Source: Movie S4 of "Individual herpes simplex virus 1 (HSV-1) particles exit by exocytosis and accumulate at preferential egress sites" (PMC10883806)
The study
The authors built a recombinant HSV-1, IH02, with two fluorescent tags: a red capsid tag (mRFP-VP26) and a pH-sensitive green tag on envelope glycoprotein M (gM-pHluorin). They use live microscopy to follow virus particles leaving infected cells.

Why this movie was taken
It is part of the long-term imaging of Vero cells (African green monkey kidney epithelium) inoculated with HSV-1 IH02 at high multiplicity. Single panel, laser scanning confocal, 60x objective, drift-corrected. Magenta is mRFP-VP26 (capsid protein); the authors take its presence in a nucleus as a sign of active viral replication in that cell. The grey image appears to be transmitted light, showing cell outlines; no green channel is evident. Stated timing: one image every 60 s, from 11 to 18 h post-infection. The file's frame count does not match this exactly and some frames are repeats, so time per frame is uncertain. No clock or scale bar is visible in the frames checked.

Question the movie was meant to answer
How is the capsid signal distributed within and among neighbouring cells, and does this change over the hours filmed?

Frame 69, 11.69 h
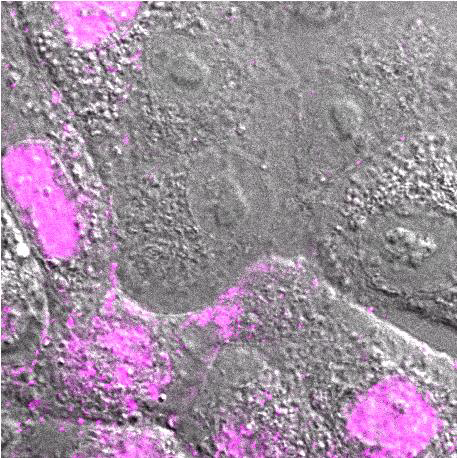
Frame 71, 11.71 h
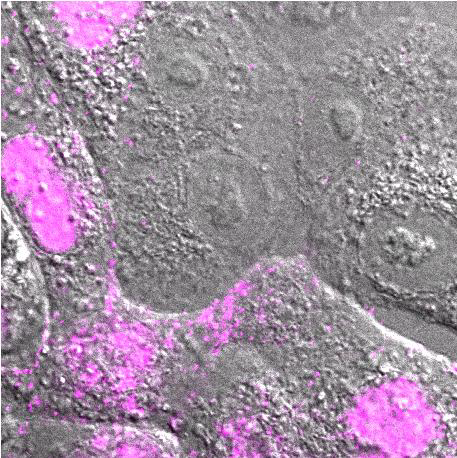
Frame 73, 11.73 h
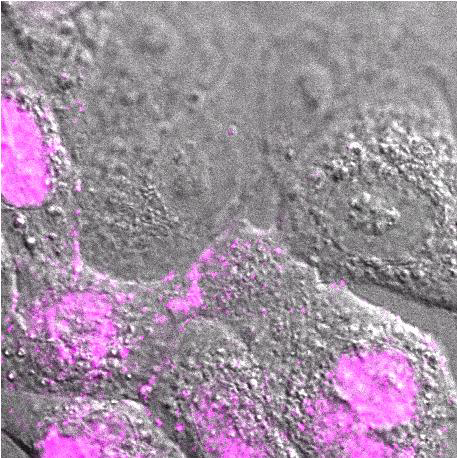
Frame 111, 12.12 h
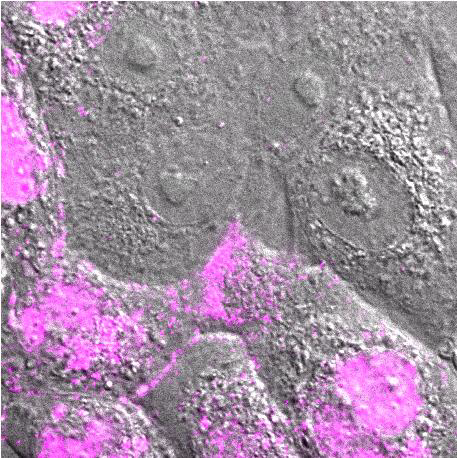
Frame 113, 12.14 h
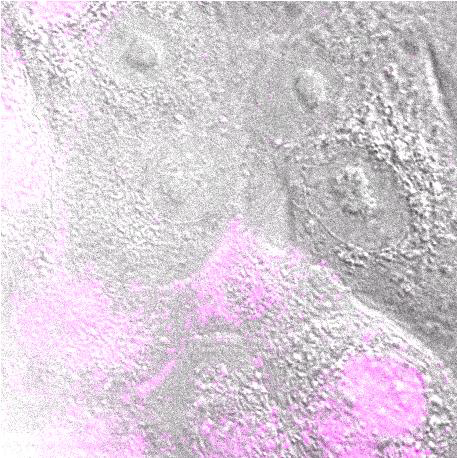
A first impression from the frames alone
The virus deposit behaves as a lasting polar cap that outlives the contact where it formed. Seen: VP26 collects at one end of this elongated cell from about 11.4 h. It stays on that end through contact peeling, retraction and rounding, and ends as a thin, continuous band on a margin that mostly faces open space (about 16.2-18.0 h). The opposite flank also loses its neighbour and shows fine retraction fibres at about 16.6-17.2 h, yet carries little VP26. Established: HSV-1 particles can gather at adherent corners and cell junctions. Inference: once founded, the site may be held by the cell's own polarity, cortex or adhesion remnants, or by particles bound to one another, without needing a living contact. The notes follow the deposit's shape but do not draw out this one-sidedness or its independence from contact.

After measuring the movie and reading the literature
Virus patch stays on cell edge, but shrinks
In one infected cell a patch of herpesvirus capsid signal stayed on its edge for about two hours after the neighbour opposite it pulled away, but it shrank, and two other edge patches in the same movie were largely lost once the cell touching them withdrew.

The tests that the 'lasting polar cap' idea most needs either came out against it or cannot be run. Of three edge deposits followed through loss of an apposed cell, one persisted and two were largely lost. Surface exposure, z-position and Golgi axis cannot be tested: the movie has no green channel, stack or Golgi marker.

HSV-1 leaves Vero cells one particle at a time and piles up at corners and junctions. In this cell, capsid signal on the corner far from the nucleus rises from about 9 to 71 overlay units by frame 141. After the upper neighbour clears it (about 16.1 h) the margin keeps a nearly unbroken band to 18 h: mean 71-88, against 7-14 on the right flank. White DIC edges clip the magenta overlay, but the difference survives in unsaturated pixels. So a one-sided band facing open space is real, in one cell and one plane.

Much speaks against special maintenance. The cap loses about 75% of its signal from frame 301 to the end and 55% during the open period, while a nearby nucleus loses 17% and keeps its mean. Its span about the nucleus widens from 36 to 52-59 degrees. Both ends still touch cells. The opposite flank gained virus when a neighbour lay against it (0-2%, then 10-26% of length) and its seam fell from about 240 to 1 bright pixels as that neighbour rounded away. A patch on the left cell's edge also vanished, between frames 581 and 689. One closed seam dimmed as well, so loss is not only a matter of opened contacts. In Movie S3 deposits lie at both poles and in S1 at several tips. Rounding or focus may explain part of every loss, since the cap's peak brightness hardly changes.

The simplest account is delivery to a preferred corner followed by ordinary surface retention and gradual run-down. That is inferred. Released HSV-1 is known to stay bound to its producer, probably through heparan sulfate, and post-Golgi carriers favour such corners even without infection. The surviving deposit was also the largest, so it may simply have lasted longest.

Fig. 10B of the source paper shows this very patch, including the final thin band, though the text I read discusses only accumulation and transfer. What is left as new is a measured decline in one cell. Surface-exposed gM-pHluorin, z-stacks and many separating cells would be needed to go further.

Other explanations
1. Site held by the cell's own secretory polarity, with continued delivery: 0.12. For: Rab6 vesicles and KIF1A gather at such sites without infection. Against: signal falls once the margin opens; S3 and S1 cells are not one-sided. No Golgi or microtubule marker, so not testable here.
2. The fall in signal is only the wedge turning edge-on or out of focus as the cell rounds: 0.45 as main cause of the fall. For: peak unchanged while profile width halves, 25 to 13 px. Against: some mass is visibly carried off by the neighbour. The same focus/rounding doubt applies to the two deposits scored as lost.
3. Cap still held by contacts at its two ends: 0.2 as a contributor.
4. Particles or matrix bound to one another (biofilm-like): 0.1. The detached piece stays as one bolus; cohesion is untested.
5. Display clipping makes the asymmetry: 0.03; rejected in unsaturated pixels.
6. Right-flank signal sits in another plane: 0.15; no z-stack.
7. Part of the deposit comes from the left or middle productive cell, since its first focus (frames 21-41) lies at their shared border: 0.3 as a contributor.

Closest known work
Nearest: PMC10883806 (opened), the same cell with the same patch and final band drawn in Fig. 10B; left over is only the measured time course after separation. PMC8704881 (opened): review; released HSV-1 stays bound to the producer for prolonged periods, probably via heparan sulfate, and Vero virions gather in pockets against substrate or adjacent cells (its ref. Mingo 2012, not opened); same retention and sites, no time-lapse of a patch after contact loss described in what I read. PMC11406995 (opened): Rab6a gathers at adherent corners, extensions and junctions with and without infection; same site choice, no contact-loss test seen. PMC8150390 (opened): HSV-2 mgG reduces trapping of progeny at the surface; retention, not polarity. Search hits only, not opened: PMC6605799 (RAB6 secretion at focal adhesions), PMC10746275 (polarized HTLV-1 biofilm and CD82), PMC3838292 and PMC3838283 (tetherin and HSV-1).

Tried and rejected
Display clipping as the cause of asymmetry (rejected). Bleaching as main cause of the fall (rejected, nuclear reference). Repeated frames or gross focus change (two bright glitches only). Strictly one-sided cell (rejected). One-sidedness as a rule (rejected). Persistence after contact loss as a rule (rejected: 1 of 3 deposits). My own earlier wording that the cap stays confined and does not spread (withdrawn: span 36 to 52-59 deg). Not runnable: surface exposure (no green channel), z-position, Golgi axis, whole perimeter. Edges and fences are hand-drawn on a clipped overlay, so percentages are estimates.

